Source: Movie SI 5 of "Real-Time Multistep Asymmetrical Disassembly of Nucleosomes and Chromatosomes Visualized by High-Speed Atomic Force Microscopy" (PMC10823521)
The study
The authors use high-speed atomic force microscopy (HS-AFM) to film single nucleosomes, H1-bound nucleosomes (chromatosomes) and partial nucleosomes on mica in buffer, following the histone core and its DNA arms over time. No cells are filmed.

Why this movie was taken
To characterise a purified particle of known composition, for comparison with particles seen in nucleosome movies. It shows a de novo tetrasome, assembled from recombinant human H3·H4 tetramers, without H2A·H2B, on DNA carrying the 601 positioning sequence. The DNA is apparently the 447 bp template, with 200 bp on the flexible side and 100 bp on the rigid side. There is one panel and no fluorescent marker: colour is surface height (dark blue low, green higher), with a bar at right marked 1 and 2, probably nm. The histone core is the higher, compact part; the DNA arms are lower and thread-like. The paper gives 1 or 2 frames per second for its HS-AFM; the rate for this movie, its playback speed and a scale bar are not given. The movie was identified from file order and the supplement list.

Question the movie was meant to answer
How do the histone core and DNA arms of a tetrasome built only from H3·H4 behave over time under continuous scanning?

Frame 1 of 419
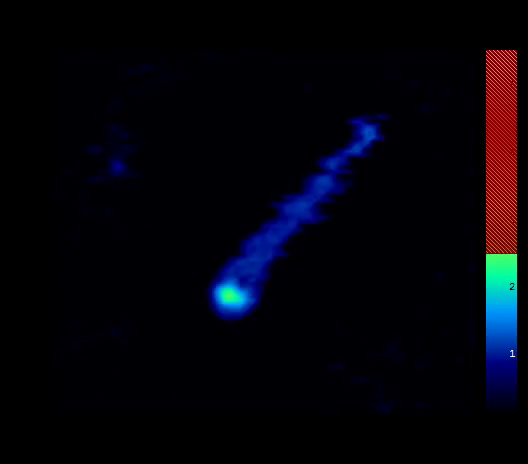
This is a tetrasome, a subnucleosomal particle in which an (H3·H4)₂ tetramer holds DNA without the two H2A·H2B dimers. In chromatin assembly, H3·H4 is deposited first and organises the central DNA around the dyad. H2A·H2B then joins and secures the outer turns, completing about 147 bp of wrapping. From other work, the tetramer organises about the central 60 bp [PMC9496766], less than one turn, so more DNA is left free in the arms. The 601 sequence favours one position, and its flexible and rigid sides differ in how readily they bend around histones. Repeated scanning will test whether the tetramer keeps its grip and position, and how freely the arms move while weakly held on mica.

At the start the particle is intact: a single compact core stands about 2.4–2.5 nm high at one end of DNA about 1 nm high. Both arms probably leave the core on the same side and run together, since the DNA is broad near the core, with a faint low gap, and narrows to what may be the longer arm alone. That fits DNA bent sharply around the tetramer, though the arms are not resolved separately. The ragged, streaked edges suggest that the DNA is shifting between scan lines, while the core is better anchored.

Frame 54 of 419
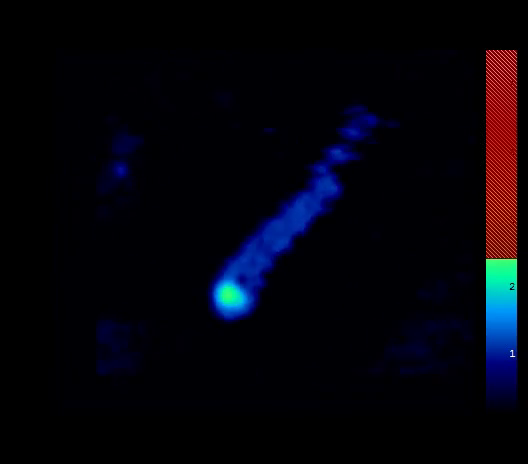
The tetramer keeps its grip while the DNA it holds keeps fluctuating. The core stays in place at about 2.4 nm, with no stepwise loss of height and no sliding away from the bend, so (H3·H4)₂ alone is enough to hold the DNA through these repeated scans. The low gap beside the core is now clearer and has come back repeatedly, which strengthens the reading that two arms leave separately and then converge.

Further out, the paired arms bulge and pinch reversibly, probably as they separate, press together or cross; the frames cannot tell these apart. Thermal motion on weakly binding mica would do this, perhaps with some pushing from the tip. The far end, presumably the longer arm alone, moves most: it hooked sideways and returned, and is now broken into faint patches, which fits DNA moving faster than the scan rather than being cut. Mobility thus rises with distance from the histone anchor.

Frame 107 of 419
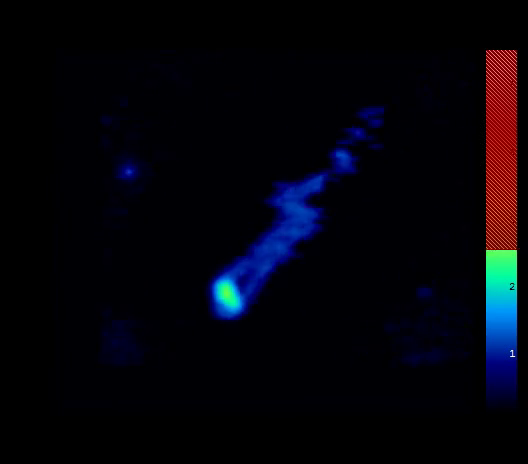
The tetramer still grips the same bend of DNA while its arms keep changing shape. Beside the core, the gap has opened into a narrow slot with a thin strand on each side, the best evidence yet that two arms leave separately and converge. The gap also shrinks and reopens, so the arms probably approach and part without the core letting go.

The core alternates between round and oval, staying in place at about 2.3–2.6 nm; one dip to about 2.2 nm was gone in the next scan. The tetramer and its bent DNA may be rocking or flexing on the mica, but scan distortion could also contribute; it is not progressive unwrapping.

The outer arm swung well sideways and then realigned, as expected for a loosely adsorbed end. Now the paired stretch itself zigzags, so bending reaches closer to the core, though movement during the scan may exaggerate it. The paired stretch shows no lasting change in length, which argues against large-scale sliding of the tetramer.

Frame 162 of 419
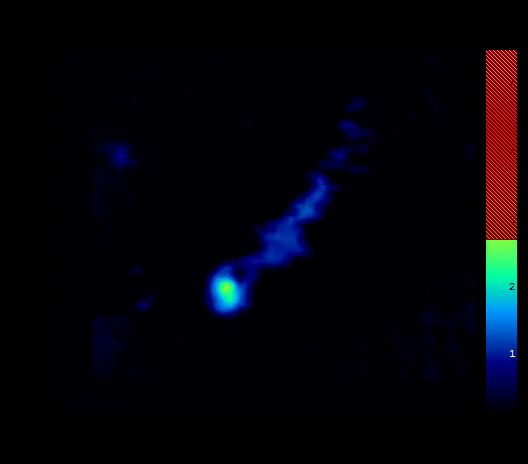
The tetramer still holds its DNA, but the two arms now meet much closer to it, so the entry-exit region is flexing without the particle coming apart. The gap beside the core opened into a rounded loop, shrank until barely visible, and is now a small eyelet closed by a narrow neck. Beyond the neck the arms bulge into a broad patch, then narrow again. Without H2A·H2B to secure the outer turns, DNA close to the tetramer is probably free to change its exit angle; the arms may be crossing or only pressed together. In magnetic-tweezers work, tetrasomes flip between left- and right-handed wrapping [PMC4623960], which could also bring arms together or apart, but height images like these cannot show handedness.

The outer arm straightened, hooked, realigned and is again in faint patches, so its mobility is recurrent rather than progressive loss of DNA. The core stays in place at about 2.4–2.7 nm, changing only between oval and rounder outlines, with no sign of tetramer loss or large-scale sliding.

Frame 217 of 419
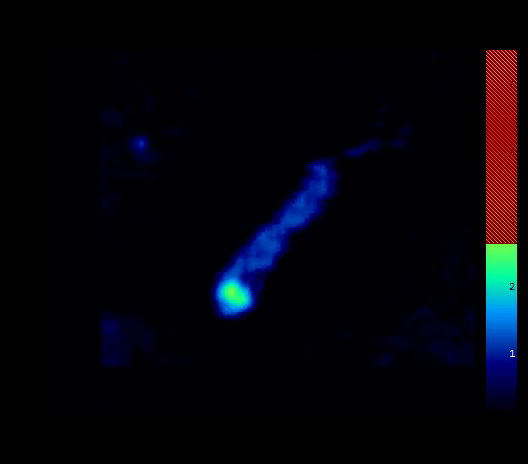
The tetramer keeps its DNA bent while the entry-exit region goes on opening and closing, so the tight neck seen earlier was a passing arrangement of the arms. The eyelet beside the core nearly vanished, returned as a clear ring closed by DNA, then faded again; the arms now leave as one stronger strand and one faint one. The core briefly became elongated and notched, then compact again at about 2.6 nm, slightly higher and broader than at the start. The change of outline could be the tetramer and its DNA rocking or flexing, or scan distortion, but not lasting unwrapping.

The paired stretch now ends abruptly in a thin, low thread, probably where the shorter arm stops and the longer continues alone. That junction kinked sharply and straightened, while the thread swung sideways and again breaks up as it moves. The paired part looks longer than the thread, which fits a 100 bp difference between arms, each lengthened by DNA that H2A·H2B would otherwise hold. This junction stays at a similar distance from the core, arguing against large-scale sliding.

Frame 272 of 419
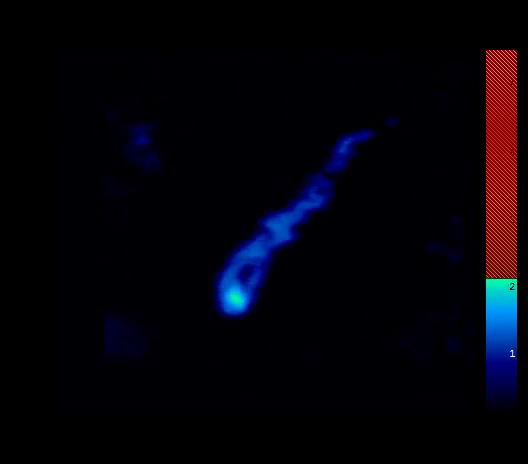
The tetramer still holds the bend, but its core has become lower and smaller over the last few scans. Its peak stayed near 2.5 nm through most of this interval, with brief dips to about 2.3 nm that recovered at once. It then fell step by step from about 2.5 to 2.1 nm over five scans (frames 262–272), and the part standing above the DNA shrank by a third or more. The DNA keeps its usual height of about 1.1 nm, so the change is confined to the core. Some DNA may have peeled from the tetramer, histone may have been lost, or the particle may have tilted or been pressed by the tip. Several scans of decline make a passing flicker less likely, though whether it lasts is still open.

The eyelet beside the core flickered faintly, then opened into a clear loop with a strand on each side. This wider loop would fit a little DNA released at the entry-exit region. Farther out, the arms kinked, straightened and pinched again. The outer thread swung and folded sharply before realigning, and the core has barely shifted, so there is still no sign of large-scale sliding.

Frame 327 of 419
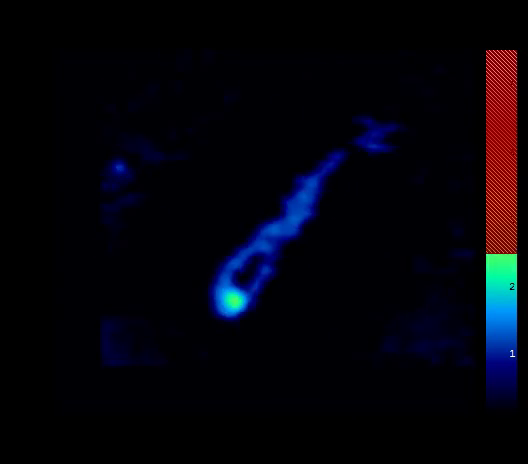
The tetrasome briefly opened its arms completely and brought them back together while the tetramer held on. For four scans early in this interval, two separate strands ran from the core: a longer one, at times sharply kinked near the tetramer, and a fainter one that ended about halfway along it. That is the clearest support yet for two arms of unequal length, roughly as expected for 100 and 200 bp plus DNA that H2A·H2B would otherwise hold. The shorter arm's faint patches and the gap at its base fit DNA moving during the scan, since the arms soon rejoined. Their pairing is therefore a reversible contact, probably loose apposition or crossing on mica.

The core has not gone back to its former size. It now averages about 2.25 nm instead of 2.5 nm, and the part standing above the DNA covers about 30% less area, although its peak touches 2.4–2.5 nm in a few scans, including this one. Over the same scans the entry-exit loop stands open far more often and wider than before, and the DNA keeps its usual height. Lasting release of a little DNA from the tetramer would explain both changes. Loss of an H3·H4 dimer cannot be excluded, but the occasional full-height scans make it less likely.

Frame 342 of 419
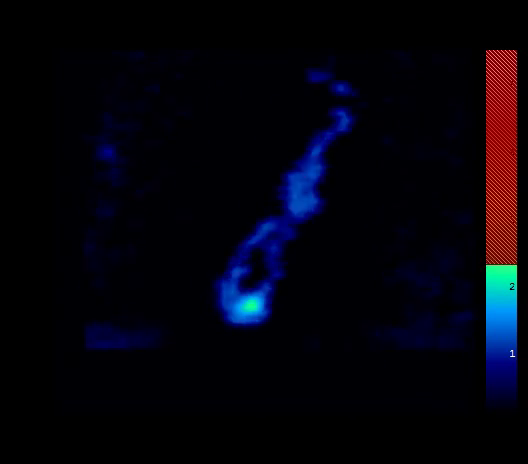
The tetramer still holds the bend while the two arms spread apart over a longer stretch, so the loop beside the core is now about its widest and its closing neck lies farther out. This was not a smooth opening: one strand blurred and broke up midway, then both strands reappeared and separated. Beyond the neck the arms meet again in a broad patch, probably pressed together or crossing. The outer thread swung sideways and has come back into line.

The core's peak dipped to about 2.1 nm, recovered to about 2.4 nm within a few frames, and is now about 2.3 nm. It thus fluctuates around a mean of about 2.2 nm and does not return to its early 2.5 nm, and with the wider loop this favours DNA contacts that have been loosened for good rather than a passing dip. What differs now is that the peak sits nearer the previously fainter strand, with a lower shoulder toward the other. The particle may have rocked, or some DNA may have peeled from one side or slid slightly across the tetramer; one frame, open to scan distortion, cannot decide.

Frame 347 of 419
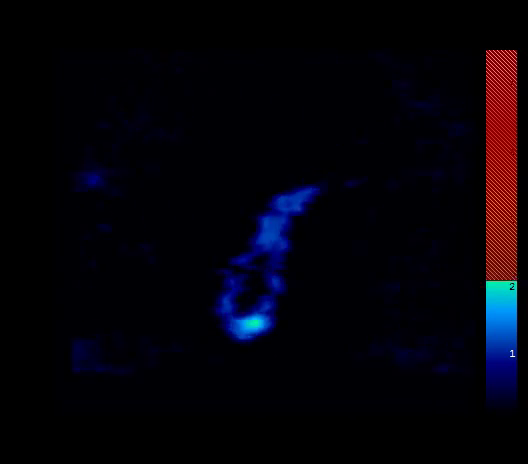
The tetramer keeps hold of its DNA while the entry-exit region passes through two quite different shapes. First the core became compact and oval, losing the low shoulder seen before, so that shoulder was transient and need not mean lasting peeling or sliding. The arms then formed a long, narrow eyelet of two clearly resolved strands. Now they splay wider from opposite sides of a smaller, flattened core, and a broken strand crosses toward the closing neck, probably DNA moving during the scan.

The core reads about 2.1 nm in both shapes. With the smaller outline and wider exit, this would fit some DNA released from the tetramer, but rocking or tip pressure remain possible; several frames repeat one scan, so the low height is not yet shown to persist.

The arms also look shorter overall, and the outer thread has almost vanished after swinging sideways. Probably it is moving too fast to trace, or the arms have buckled; a shrinking core argues against extra wrapping.

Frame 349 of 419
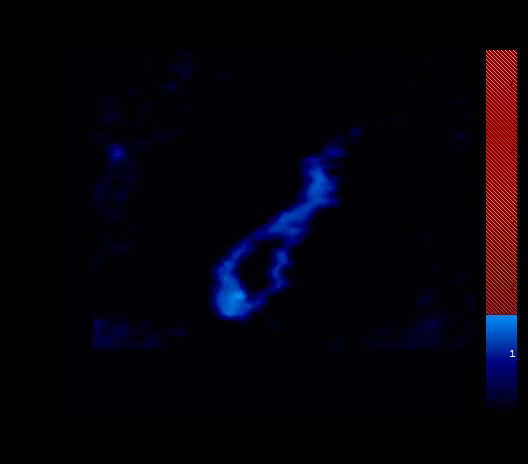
The tetramer has probably begun to let go: between two consecutive scans the core falls from about 2.1 to about 1.6 nm, well below its earlier dips, while the DNA stays near 1 nm. It remains a broad, slightly raised knob where the DNA bends. DNA peeling away, loss of one H3·H4 dimer, or departure of the whole tetramer leaving bent DNA could each explain this. Tilting or tip pressure is still possible, so the next scans must show whether the height returns. The drop follows a long spell in which the core was already lower and smaller than at first, so that spell was probably early loosening.

The DNA opens into a wide loop, one strand merging into the knob and the other leaving from its base. The knob also seems to have shifted by about its own width against the surrounding mica, suggesting a weakened anchor. The arms trace farther again, with the outer thread back in patches, so their apparent shortening was not lasting; released DNA could add length too.

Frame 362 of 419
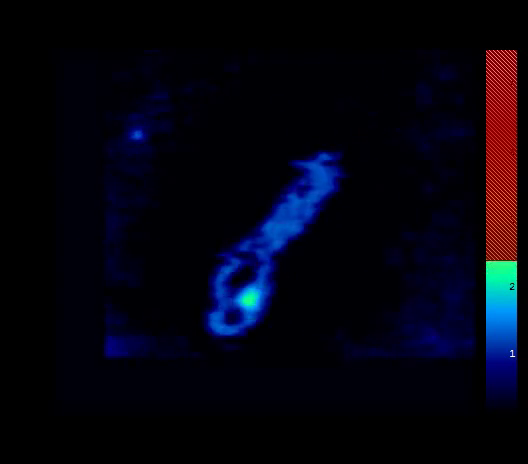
The histones have not left for good: the core rises again to about 2.1–2.4 nm, but the tetramer has lost its fixed place at the bend and now moves along the DNA. First the low knob opened into a small ring at about 1.7 nm, probably a loosened turn of DNA. A compact core then reappeared on one side of the bend, shifted partway up the opposite strand, dropped back toward the bend, and now sits on the first side. Each time, nearby DNA is left bare at about 1 nm.

This ends the earlier picture of no sliding. Loosened DNA contacts would let the tetramer slide or hop between strands held close together; these scans are too sparse to tell which. Loss of one H3·H4 dimer remains possible, since the core looks narrower.

The core now sits between a small bare loop and the entry-exit eyelet, and may be bridging two strands. Beyond it, the arms have paired again after narrowing and swinging aside.

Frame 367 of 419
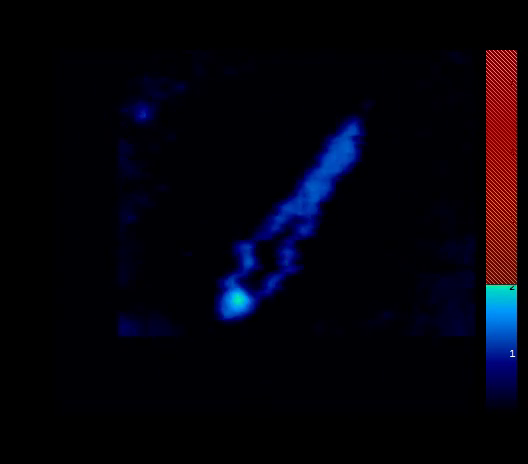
The tetramer has moved back to the bend and the bare DNA loop beyond it has gone, so its displacement was reversible, at least for now. In the intermediate shape the core flattened and sat lower on its strand, while the small loop shrank to a shallow dip beside it. Now one rounded, broader core fills the bend. The bend itself has hardly moved against the mica, so the core shifted relative to the DNA, probably by a short slide or by rewrapping the loosened turn. These few distinct scans cannot separate the two.

The core's broader outline weakens the case for a lost H3·H4 dimer, but its peak has fallen from about 2.3–2.4 to about 2.0 nm, so its grip may still be loose. The entry-exit loop first closed into a squarish ring, then lengthened, with both strands broken and one nearly detached from the core, which fits moving DNA. Farther out, the pinched arms have straightened and lie together, reaching farther.

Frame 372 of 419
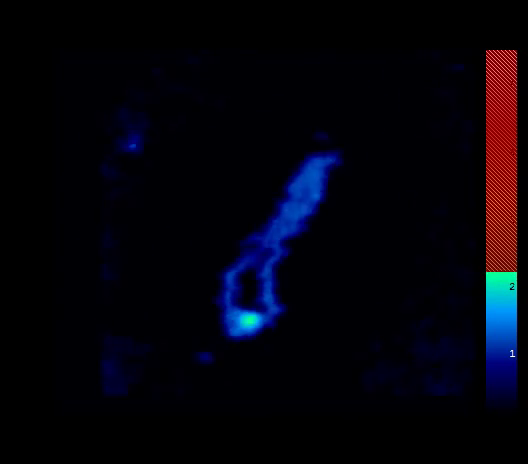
The tetramer stays on the DNA but still has no settled position at the bend. In the first new shape its peak, only about 2.1 nm, bridges the bases of the two strands, with a broad lobe of roughly 1–1.5 nm beyond it. That lobe is probably a short loop of DNA pushed out past the tetramer and too tight to resolve, like the bare loop seen earlier; a tilted particle could look similar. The lobe has now shrunk to a low shoulder on one side, and the peak, about 2.2 nm, sits nearer the other strand. The tetramer may be sliding a short way and taking DNA back up, but with only two new distinct scans, rocking remains possible.

The partial height recovery argues against progressive histone loss. Both strands of the entry-exit loop are again continuous to the core, so the earlier breaks were moving DNA, not damage. The outer arms zigzagged sharply, then paired and straightened, reaching less far than before.

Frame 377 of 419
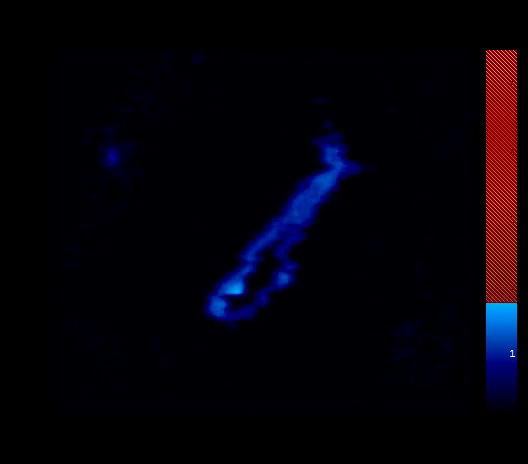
The tetramer has lost its compact form at the bend again. Its peak falls from about 2.2 nm to about 1.8 nm in one new scan, and the raised material spreads as a ridge along one strand, leaving much of the bend as thin DNA near 1 nm. DNA has probably been released into the loop, which is now rounded and open where the core had filled it. Tilting or tip pressure could add to the low height.

In the next scan the ridge has become two knobs near the bend, at most about 1.75 nm high. The taller one ends in a straight edge along a scan line, so the histones probably moved while being imaged; separation into two H3·H4 dimers is possible but unproven. A smaller knob on the opposite strand could be a kink or crossing.

My earlier view that recovery argued against progressive histone loss is now weaker. The arms zigzagged, then straightened and stayed paired, so the bent DNA is outlasting firm histone anchoring.

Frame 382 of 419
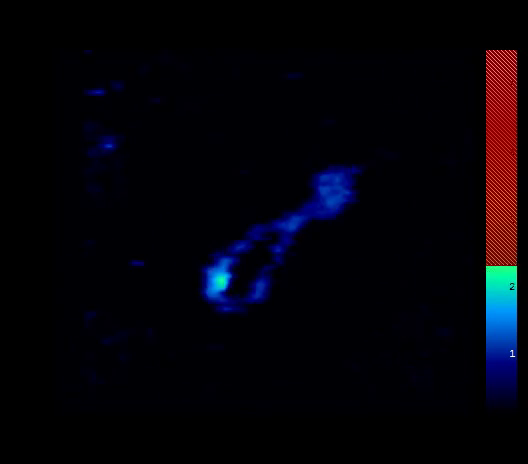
The tetramer is compact again, but it has re-formed on one strand of the loop rather than filling the bend. Over two new scans its peak climbs from about 1.75 to 2.05 and then 2.3 nm, and the two knobs give way to a single peak on that side. The histones have therefore stayed on the DNA, and separation into two H3·H4 dimers now looks less likely, or was brief. The tetramer has probably regained DNA contacts or settled back upright; height alone cannot separate these.

The bend is first a broad, low end, then a thin, broken strand near 1 nm, so most of it appears free of histone. The loop closed into a rounded ring and then lengthened, its strands patchy as they moved. Beyond it, the arms blurred and frayed, then narrowed into a neck leading to a broad patch at the far end. The outer arm has probably folded back on itself, shortening its reach without loss of DNA.

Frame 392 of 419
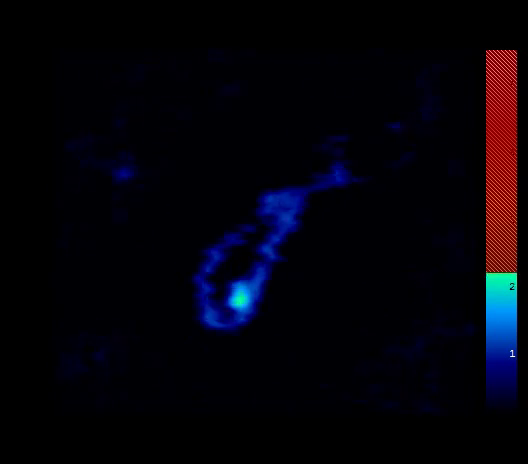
The tetramer is no longer holding one fixed site: it has ended up on the opposite strand of the loop, leaving the bend as bare, continuous DNA near 1 nm. It first dropped to a corner of the bend at about 2.4 nm, then flattened to about 1.9 nm. One new scan later it was a round, compact core on the other strand at about 2.1 nm, and it has stayed there at about 2.2 nm. The core shifted only modestly in the image, whereas the loop pushed out past it, so DNA probably slid past the tetramer around the bend. A hop across the loop, briefly touching both strands, is also possible because no intermediate was caught.

A single core on both strands further weakens the idea of two separated dimers, though losing one dimer cannot be excluded. The bend persists without histones, probably because the paired arms close the loop. The outer arm stretched out, supporting its earlier folding, then shortened and broadened again.

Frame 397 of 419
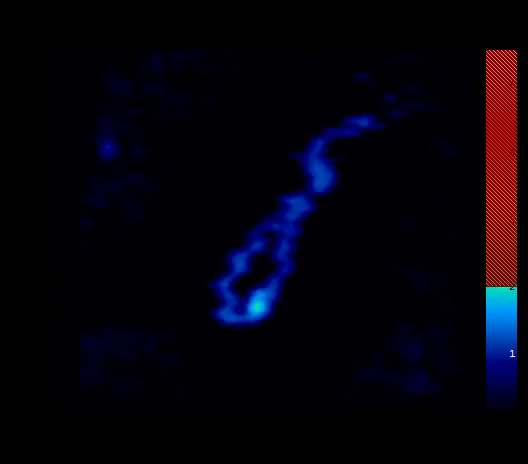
The tetramer is still shuttling between the bend and one strand of the loop, so its move onto that strand was not a final new site. In one new scan the core sits at the bend again, small and flattened, its peak down from about 2.2 to just under 2.0 nm. In the next it is back beside the bend on the same strand as before, at about 2.0 nm, leaving a bare corner of DNA. Returning by way of the bend favours short slides along the DNA, or the loop shifting past a held tetramer, over hops across the gap, though scans this sparse cannot exclude hopping. The low, narrow core suggests fewer DNA contacts; loss of one H3·H4 dimer remains possible.

The loop first widened, with one strand interrupted near the neck, then narrowed with that strand continuous again, so it was moving, not cut. The outer arm drew into a thick, higher end, probably folded on itself, and then stretched out into a patchy thread.

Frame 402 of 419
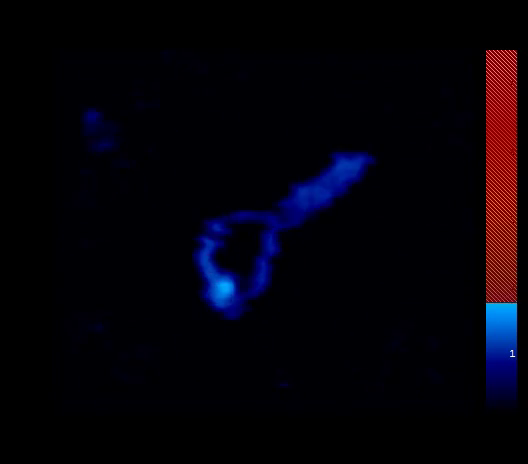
The tetramer has crossed the bend to the opposite strand of the loop, and this time a scan caught it on the way. From its place beside the bend it first appears as a broad, flattened lump at the corner that had just been bare. One new scan later it is a smaller, round core at the base of the opposite strand, with a low tip of DNA left beyond it. Passing through the corner strengthens the case for short slides along the DNA, or DNA feeding past the tetramer, over a hop across the gap.

The peak has fallen from about 2.0 to about 1.75 nm and stays there in both shapes, so the low height is not tied to one outline. Fewer DNA contacts or loss of one H3·H4 dimer would fit, but earlier lows recovered.

The loop lengthened, then rounded out, while the outer arms shortened into a broad strip, probably folded or lying side by side.

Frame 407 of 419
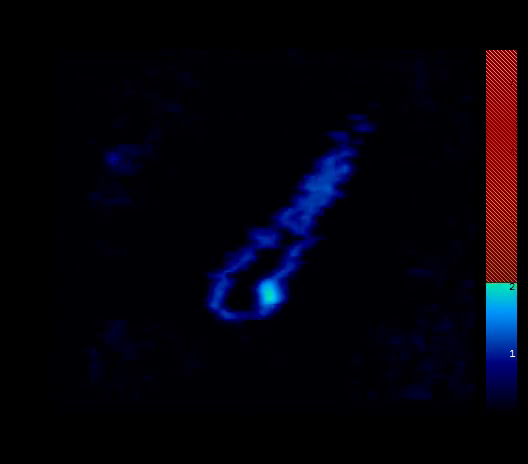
The tetramer has changed strands again, and its height partly recovers with the move. In the first new scan it sits farther from the bend on the same strand, as a broad, uneven lump of about 1.8 nm, with the bend itself slightly thickened. One new scan later it is a compact core of about 2.05 nm on the opposite strand, leaving the bend and the old strand as bare DNA near 1 nm.

No intermediate was caught, so a fast slide around the bend, a hop across the narrowed loop and the whole loop turning over on the mica all remain possible. The regained height shows that the lowest readings are temporary, with contacts probably loosened and remade. Even so, this compact core stands about 0.45 nm below its early height and covers about half its early area, so lasting release of DNA, or loss of an H3·H4 dimer, is not ruled out.

The arms briefly bridged the loop just inside its neck, then parted into a longer loop with patchy strands. The outer arm stretched into a thin curve, supporting its earlier folding, then broadened and zigzagged into loose patches.

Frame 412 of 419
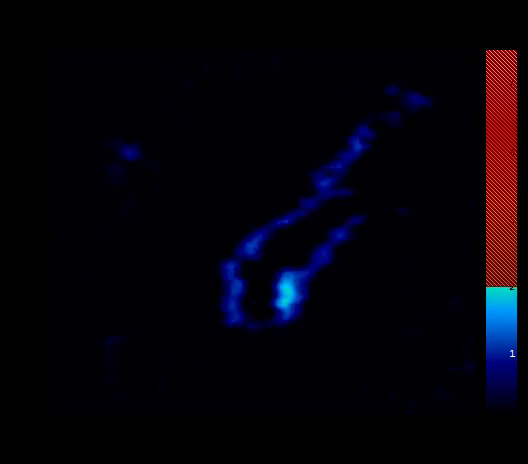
The tetramer stays on its strand while the arms let go of each other completely, so it is not what held them together. In the first new scan the compact core, about 2.0 nm, sits closer to the bend, and the loop is a smooth, closed ring with zigzagging paired arms beyond it. One new scan later the neck is gone: the bare strand runs on into a long, thin arm, while the strand carrying the tetramer ends much sooner. The shorter arm is now only about a quarter the length of the longer, against about a half when the arms first opened, so the tetramer probably lies toward the shorter arm's end, unless that tip is moving too fast to trace.

The DNA path that can be followed end to end is also nearly a fifth longer than in that first opening. If almost all 447 bp is now in view, the gain is about 70 bp, close to what a tetramer can wrap. Together with the low, narrow core, this suggests that most of the DNA has come off the histones, which stay attached by fewer contacts.

The core has stretched along its strand without losing height and sits slightly farther from the bend, as a short slide or moving contacts would produce. The bend remains, though thin and faint, so I probably gave arm pairing too much credit for maintaining it; adsorption to mica may also hold it, or it has not had time to relax.

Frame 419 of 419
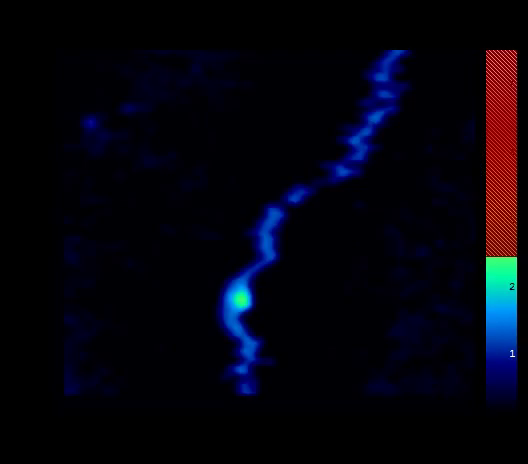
The tetramer holds on while the DNA opens from a hairpin into an almost straight path, so a closed loop is not needed to retain the histones. With the arms still apart, the core first moved back to the bend at about 1.8 nm. The shorter arm lengthened by about 60 percent while the longer arm lost a similar length, and their total hardly changed. That is what a slide along the DNA would produce, of roughly 50 bp if nearly the whole template is in view. The core then sat just along the shorter arm at about 1.95 nm. Within one further new scan, that arm swung to the far side, and the core became compact again at about 2.4 nm, near its early height.

The tetramer now sits on the inner side of a shallow curve. It may be bound mainly to that face with little wrapping, or have rewrapped DNA to nearly a full turn, sending the arms in opposite directions; height cannot separate these. Both arms reach the scan edge, so their lengths cannot be compared.

The sharp bend was therefore not fixed by the tetramer; arm pairing and mica contacts probably helped keep it. The recovered height argues against progressive histone loss, though composition remains unproven.

